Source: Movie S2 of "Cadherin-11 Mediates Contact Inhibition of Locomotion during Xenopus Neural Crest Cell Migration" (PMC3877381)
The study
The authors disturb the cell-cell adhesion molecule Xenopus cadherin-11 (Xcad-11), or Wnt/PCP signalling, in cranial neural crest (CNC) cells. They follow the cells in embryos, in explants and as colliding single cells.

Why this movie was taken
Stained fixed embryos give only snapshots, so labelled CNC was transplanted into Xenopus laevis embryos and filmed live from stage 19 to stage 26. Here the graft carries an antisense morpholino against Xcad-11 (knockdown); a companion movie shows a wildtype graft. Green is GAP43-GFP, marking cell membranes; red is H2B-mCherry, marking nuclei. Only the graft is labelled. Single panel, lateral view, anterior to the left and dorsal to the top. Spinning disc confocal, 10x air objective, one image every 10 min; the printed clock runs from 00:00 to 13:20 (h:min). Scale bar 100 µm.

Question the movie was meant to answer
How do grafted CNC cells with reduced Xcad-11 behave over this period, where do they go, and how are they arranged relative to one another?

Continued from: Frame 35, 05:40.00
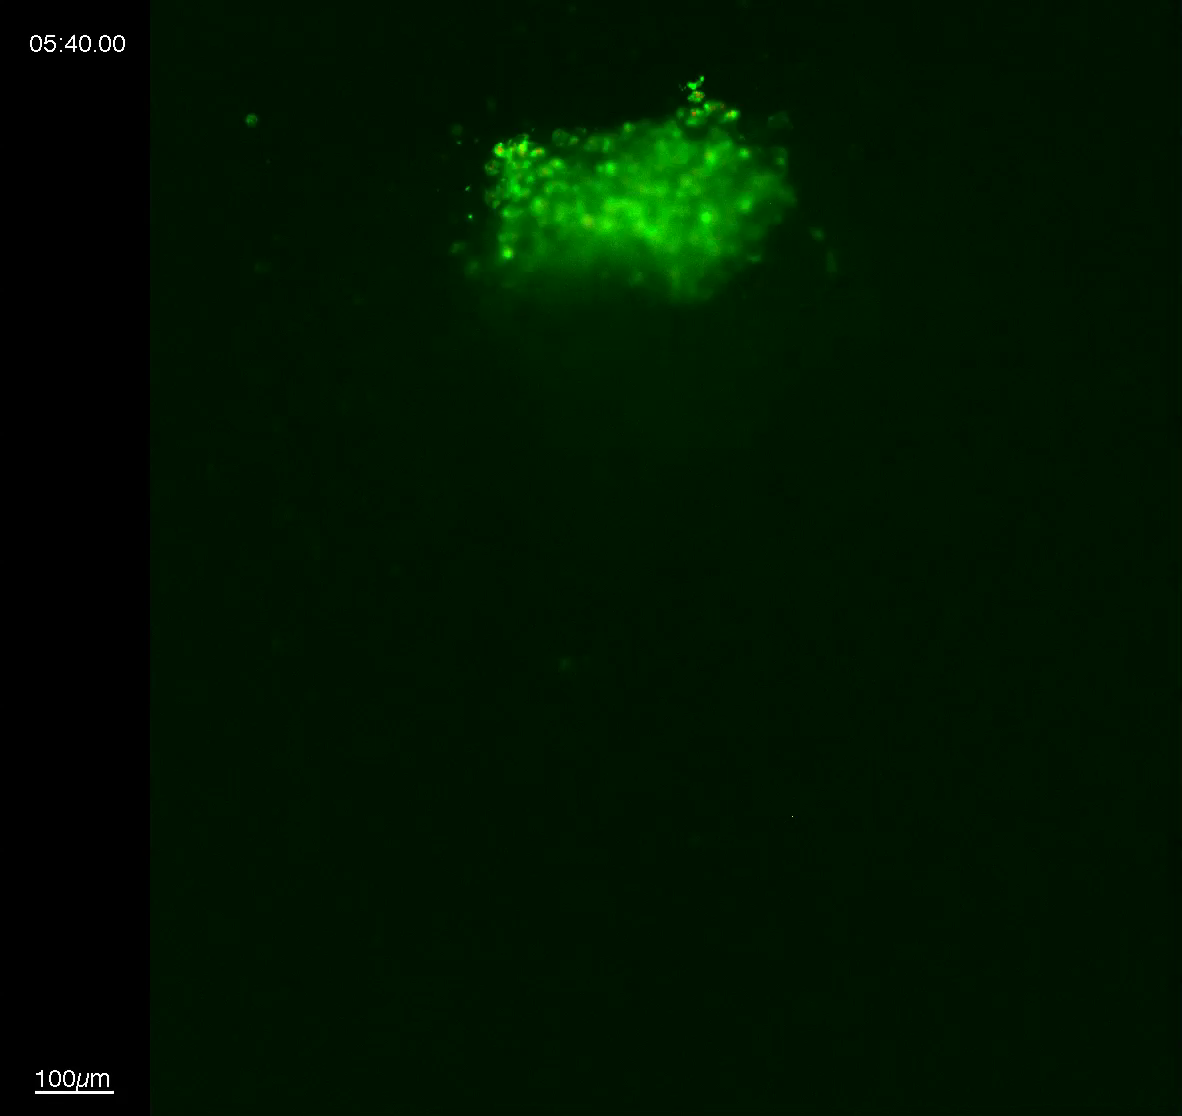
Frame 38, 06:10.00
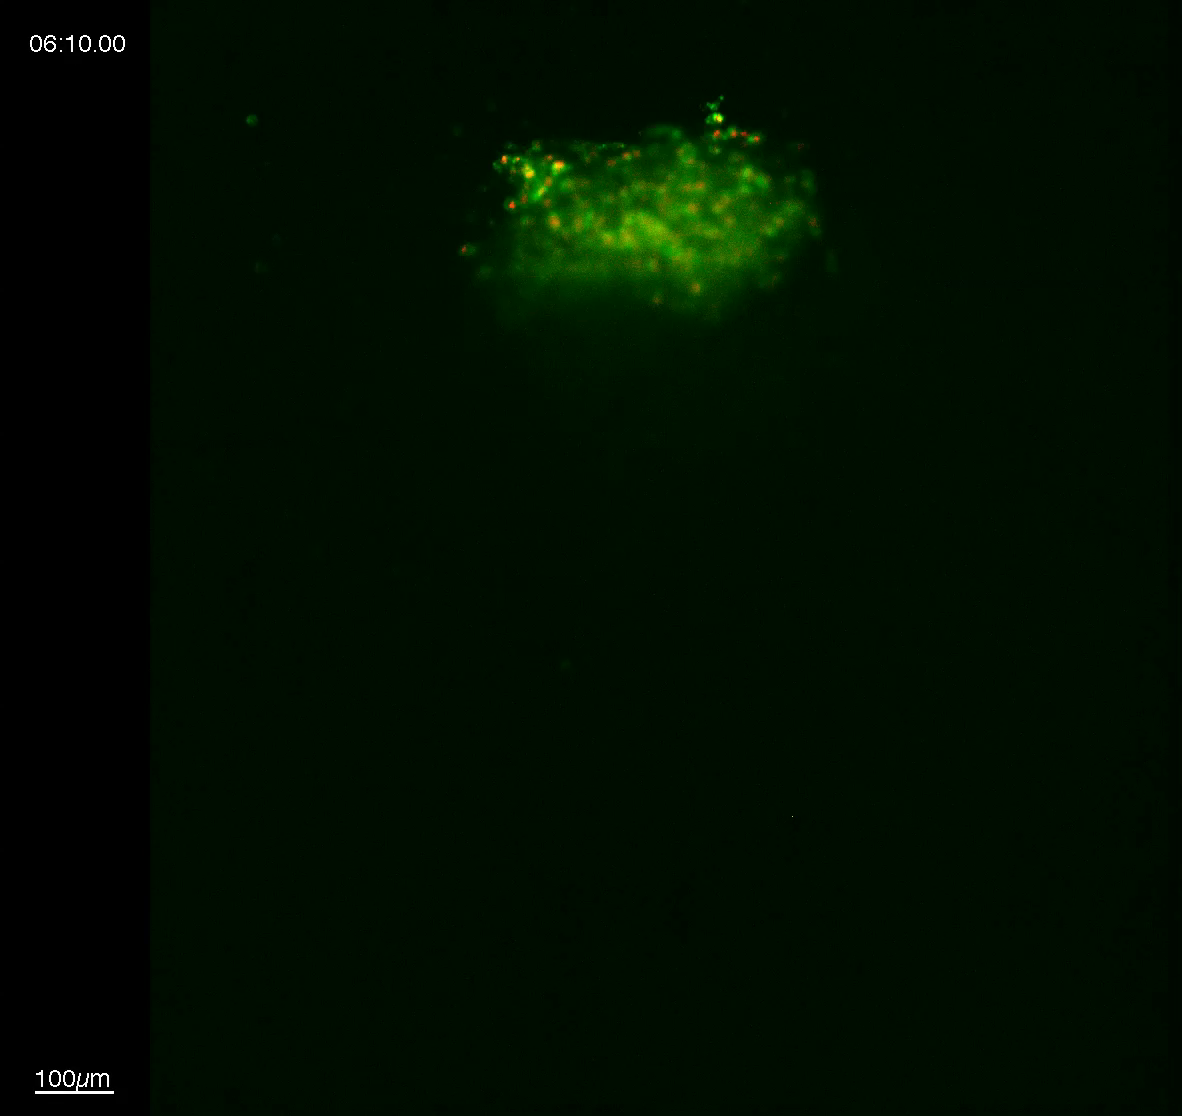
The graft has shifted as a body for the first time in a while, but still without sending out a stream. Over 30 minutes its posterior edge and posterior-ventral group move about 30 µm posteriorly and 20 µm ventrally. The posterior-dorsal cluster moves a similar distance in the same general direction, while the anterior-ventral cells move only about 10 µm. Such shared displacement fits sliding or stretching of the underlying embryo better than cells repolarising into free space, although slow collective crawling cannot be excluded.

A gap opens behind the anterior dorsal margin, where a thin GAP43-GFP line and rounded cells stay near the old edge. The main sheet is probably sinking or pulling away from poorly integrated cells.

One detached anterior-ventral cell now shows an H2B-mCherry nucleus, confirming that whole crest cells can separate. It drifts slightly back toward the graft rather than migrating outward. Nuclei now distinct at the ventral margin remain within the patch, so release of single cells and directed emigration still appear uncoupled.

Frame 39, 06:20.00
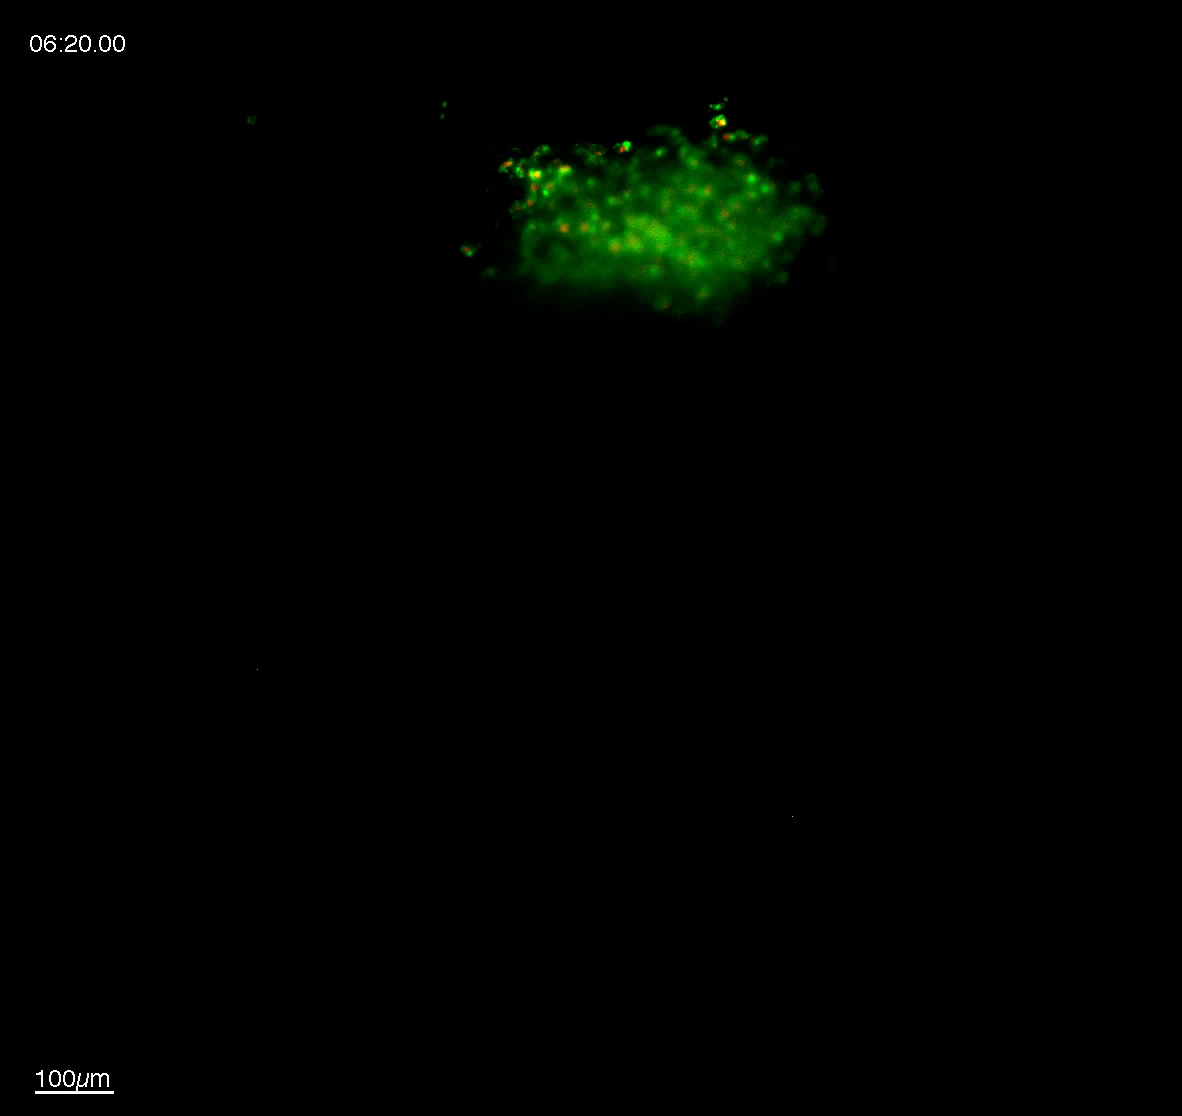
The graft keeps shifting slowly over these ten minutes, about 8 µm posteriorly and slightly ventrally, compared with about 11 µm per ten minutes in the preceding half hour. Dorsal, ventral and posterior parts share this displacement, so the collective slide has eased but not stopped, and the ventral border makes no advance of its own. Shared motion like this still fits movement of the underlying embryo better than sustained crest migration, although one interval cannot settle it.

The detached anterior-ventral cell, with its GAP43-GFP outline and H2B-mCherry nucleus, barely moves despite open space ahead. An edge cell dorsal to it shifts about 10 µm toward the graft. Separation alone is therefore not producing persistent outward movement, possibly because these cells are poorly polarised, unhealthy or lack traction.

At the dorsal margin, a rounded cell with a nucleus becomes distinct where the thin membrane line lay, supporting the idea that whole cells were left at the old edge. The haze below the graft fades with the background, so it does not show cells withdrawing.

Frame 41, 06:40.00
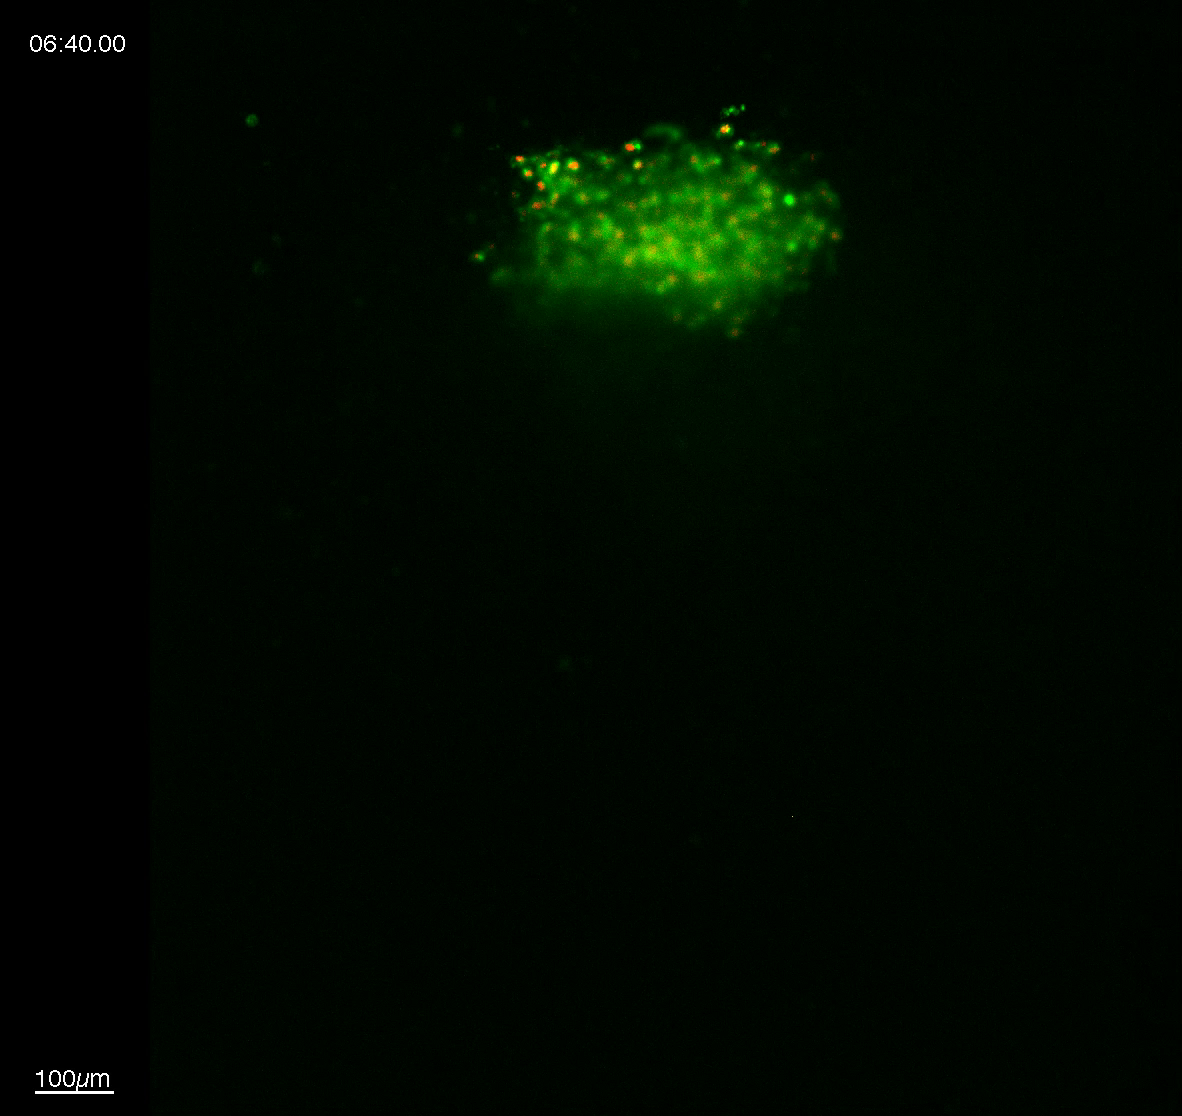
The knockdown graft continues its shift at about 1 µm per minute, and again moves more as a body than as a stream. Over 20 minutes, the posterior edge moves about 20 µm posteriorly and the detached anterior-ventral cell about 15–20 µm the same way, toward the graft. Because a separated cell and the sheet share this displacement, passive transport by growing, elongating or shifting host tissue remains the simplest explanation. Slow crawling cannot be excluded.

The shift is not uniform. The posterior-ventral group, with clear H2B-mCherry nuclei, descends about 20 µm in two similar steps, whereas the dorsal margin cells move ventrally 10 µm or less. The patch is therefore lengthening locally along its dorsoventral axis, by tissue stretch or perhaps slow collective advance. The group remains attached, so this is at most a tentative beginning.

A compact, bright GAP43-GFP spot appears near the posterior margin without a distinct nucleus. It may be a rounding cell or a membrane fragment. The haze below brightens with the background and gives no evidence of emigration.

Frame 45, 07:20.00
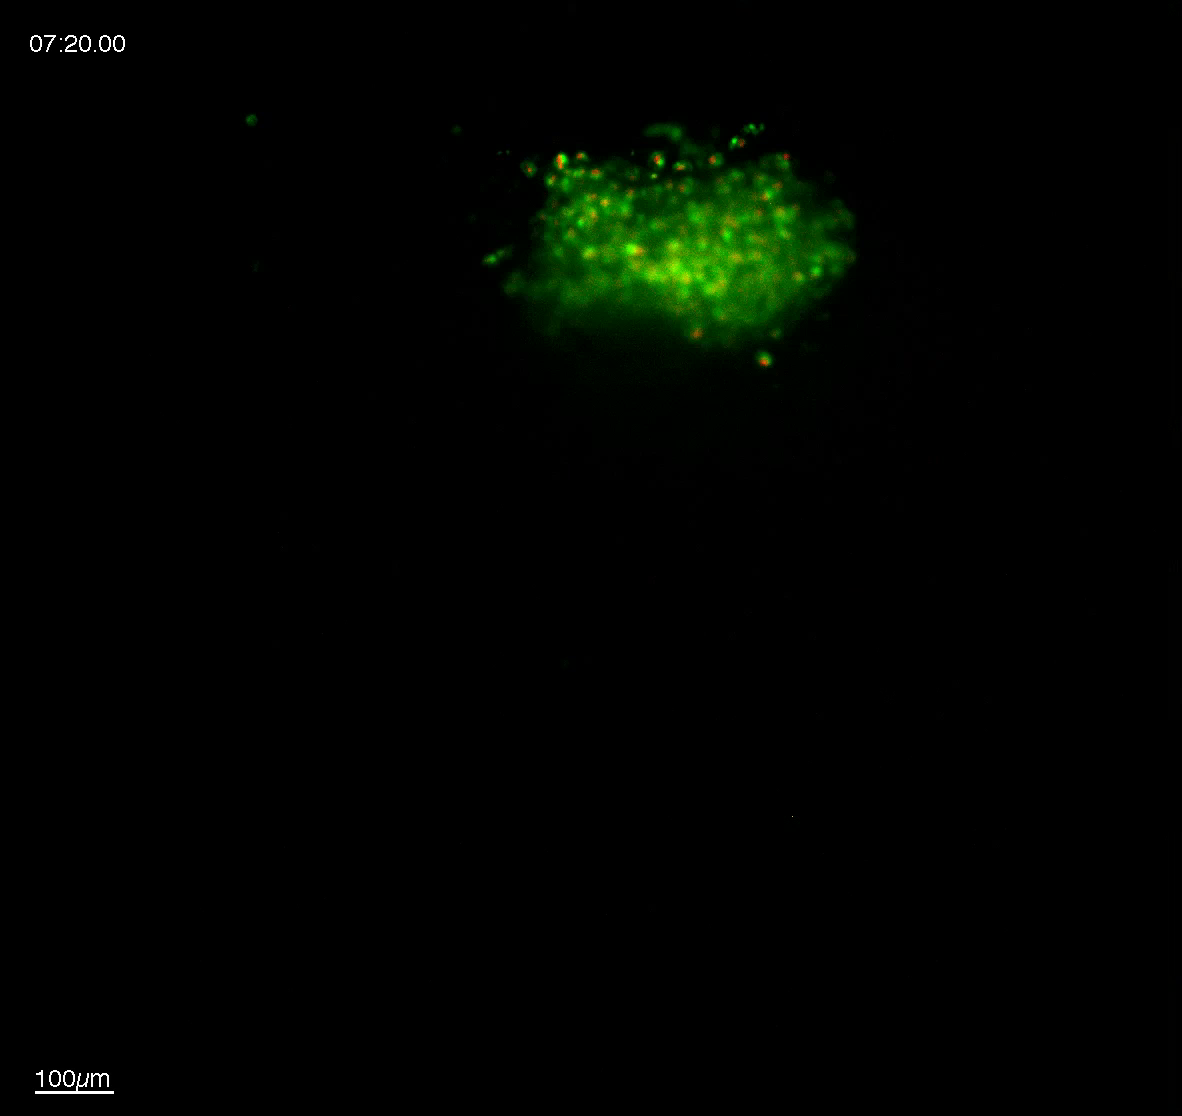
One crest cell edges out ahead of the graft, the clearest emigration so far, but most of its motion is shared. The leading cell of the posterior-ventral group, with an H2B-mCherry nucleus inside a GAP43-GFP outline, travels steadily about 50 µm posteriorly and ventrally, roughly 1.3 µm per minute, and a narrow gap opens behind it. The graft itself shifts about 35 µm in the same direction, so the cell gains only about 15 µm on the sheet, roughly 0.4 µm per minute. It is probably crawling, although local host movement could contribute. It looks rounded, and any protrusions would be hard to resolve here.

A smaller cell with fainter H2B-mCherry signal trails close behind, at the graft's edge, but the rest do not follow as a stream and the core remains cohesive. Some outward movement is therefore possible for at least one knockdown cell, but not yet for the population. The detached anterior-ventral cell moves only about 20 µm, toward the graft.

Dorsally, the gap widens as the sheet sinks away from the stationary membrane arc. Rounded nucleated cells at the gap drift posteriorly and slightly ventrally, so they are not fixed at the old edge. The bright posterior GAP43-GFP spot dims within ten minutes, but a weaker spot stays at nearly the same place in the sheet, so it may have been a briefly rounded cell as much as a fragment.

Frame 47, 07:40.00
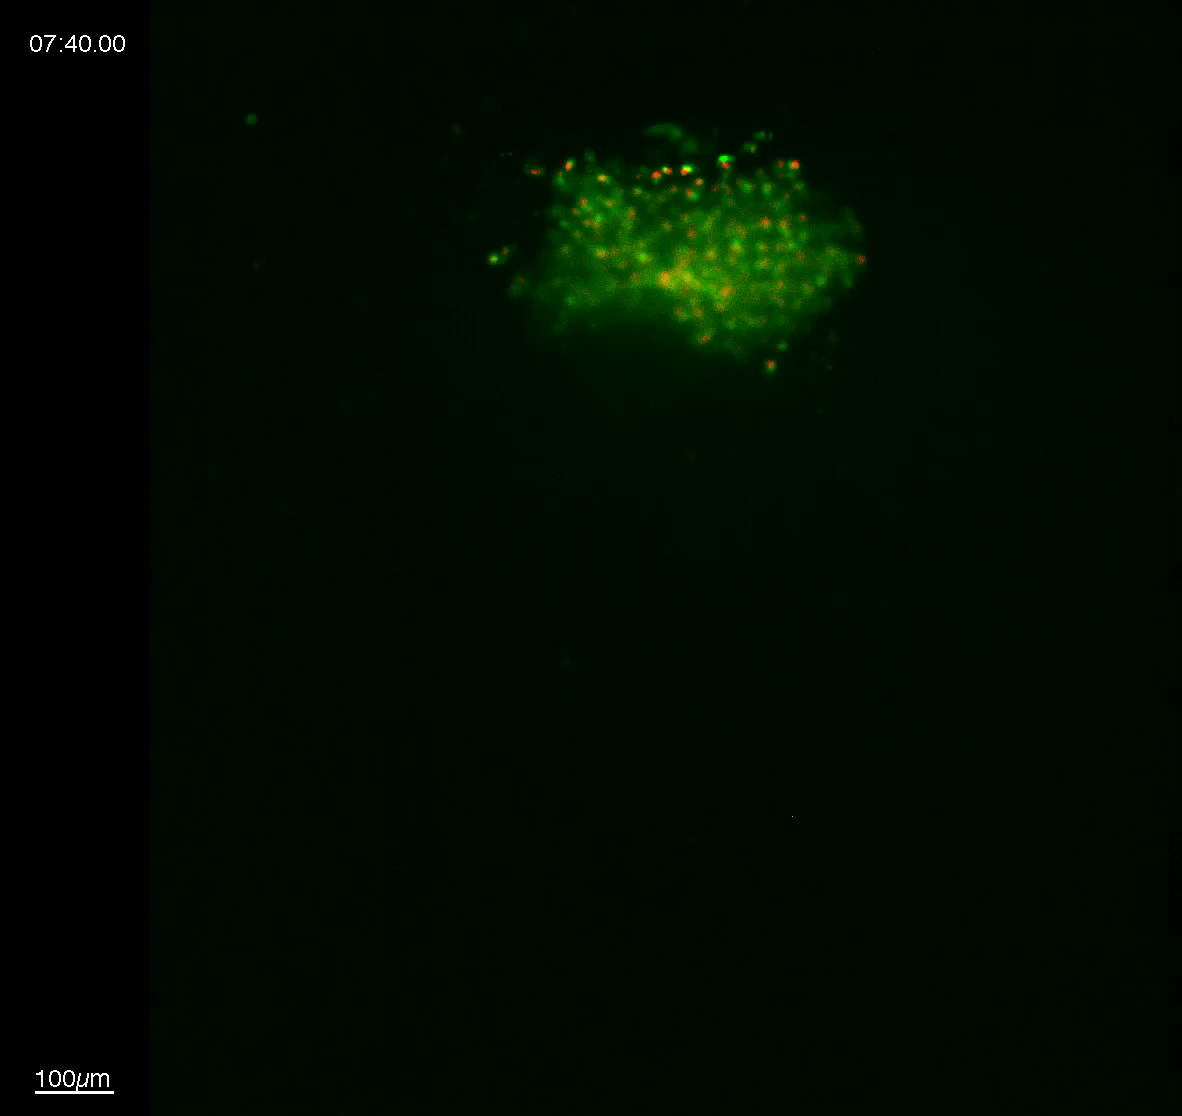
The posterior half of the graft, its margin and the escaped lead cell now shift together, so host or sheet movement explains most of this interval. Over 20 minutes the lead cell moves about 12 µm posteriorly and ventrally, roughly 0.6 µm per minute. The nucleated ventral edge cells behind it and the posterior margin move about as far, and dorsal margin cells about 10–15 µm. Its gap therefore stops widening, so its small gain on the sheet was probably a brief advance.

The smaller cell between the lead cell and the graft moves about 15 µm, mostly ventrally. It still carries weak H2B-mCherry, so it is probably a whole follower cell, but two cells moving with the sheet are not a stream.

The detached anterior-ventral cells barely move and the dorsal membrane arc stays put, so this is not whole-image drift. The sheet does not measurably lengthen along the head axis; instead its posterior half sinks about 10 µm ventrally while the anterior half sinks only a few micrometres, so it tilts. H2B-mCherry nuclei fade and return within ten minutes, a display or focus change. The core remains cohesive.

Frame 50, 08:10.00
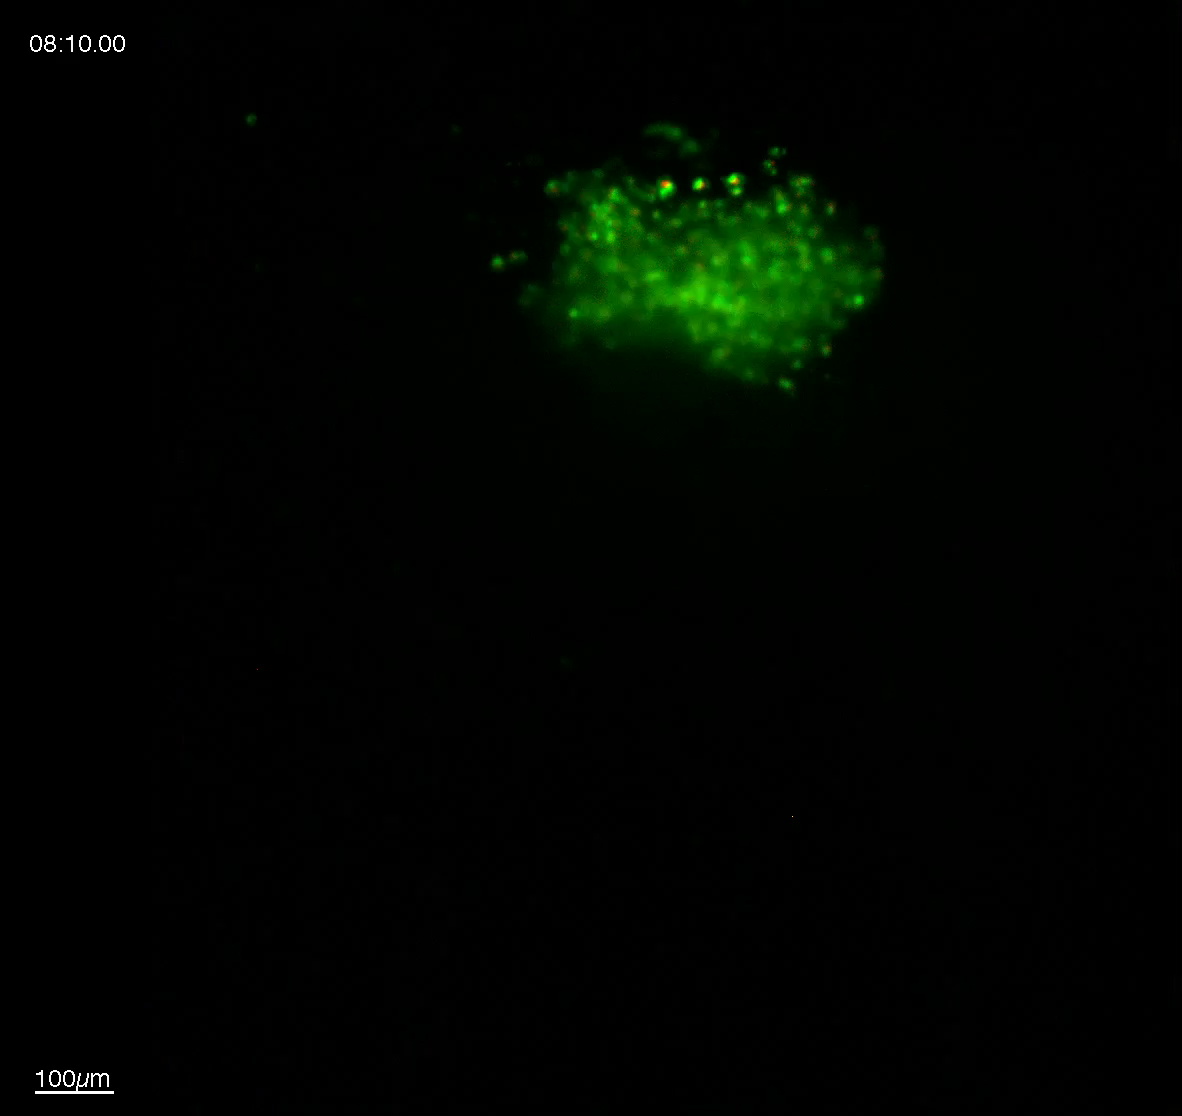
The knockdown graft is still being displaced largely as one sheet, and its lead cell has not built on its small gain. Over 30 minutes that cell moves about 30 µm posteriorly and ventrally, and the posterior margin covers nearly the same distance. Half of this comes in the last 10 minutes, when the sheet and the rounded dorsal cells step ventrally together with it, so the step is not the cell's own. The smaller follower behind the cell keeps pace. Membrane signal at the ventral border now reaches almost to the cell, so its gap has narrowed, although focus may contribute. This could be a slow collective advance, but movement or slight stretching of the host explains the shared motion more simply.

Dorsally, three rounded, nucleated cells move about 20–30 µm ventrally and posteriorly, away from the stationary membrane arc. They trail the sheet as separate cells rather than spreading into open space. An anterior-dorsal cell also draws back toward the graft, while the anterior-ventral pair shifts only about 7–15 µm.

H2B-mCherry dims everywhere in the final 10 minutes, too uniformly to mean nuclear loss. No stream has formed.

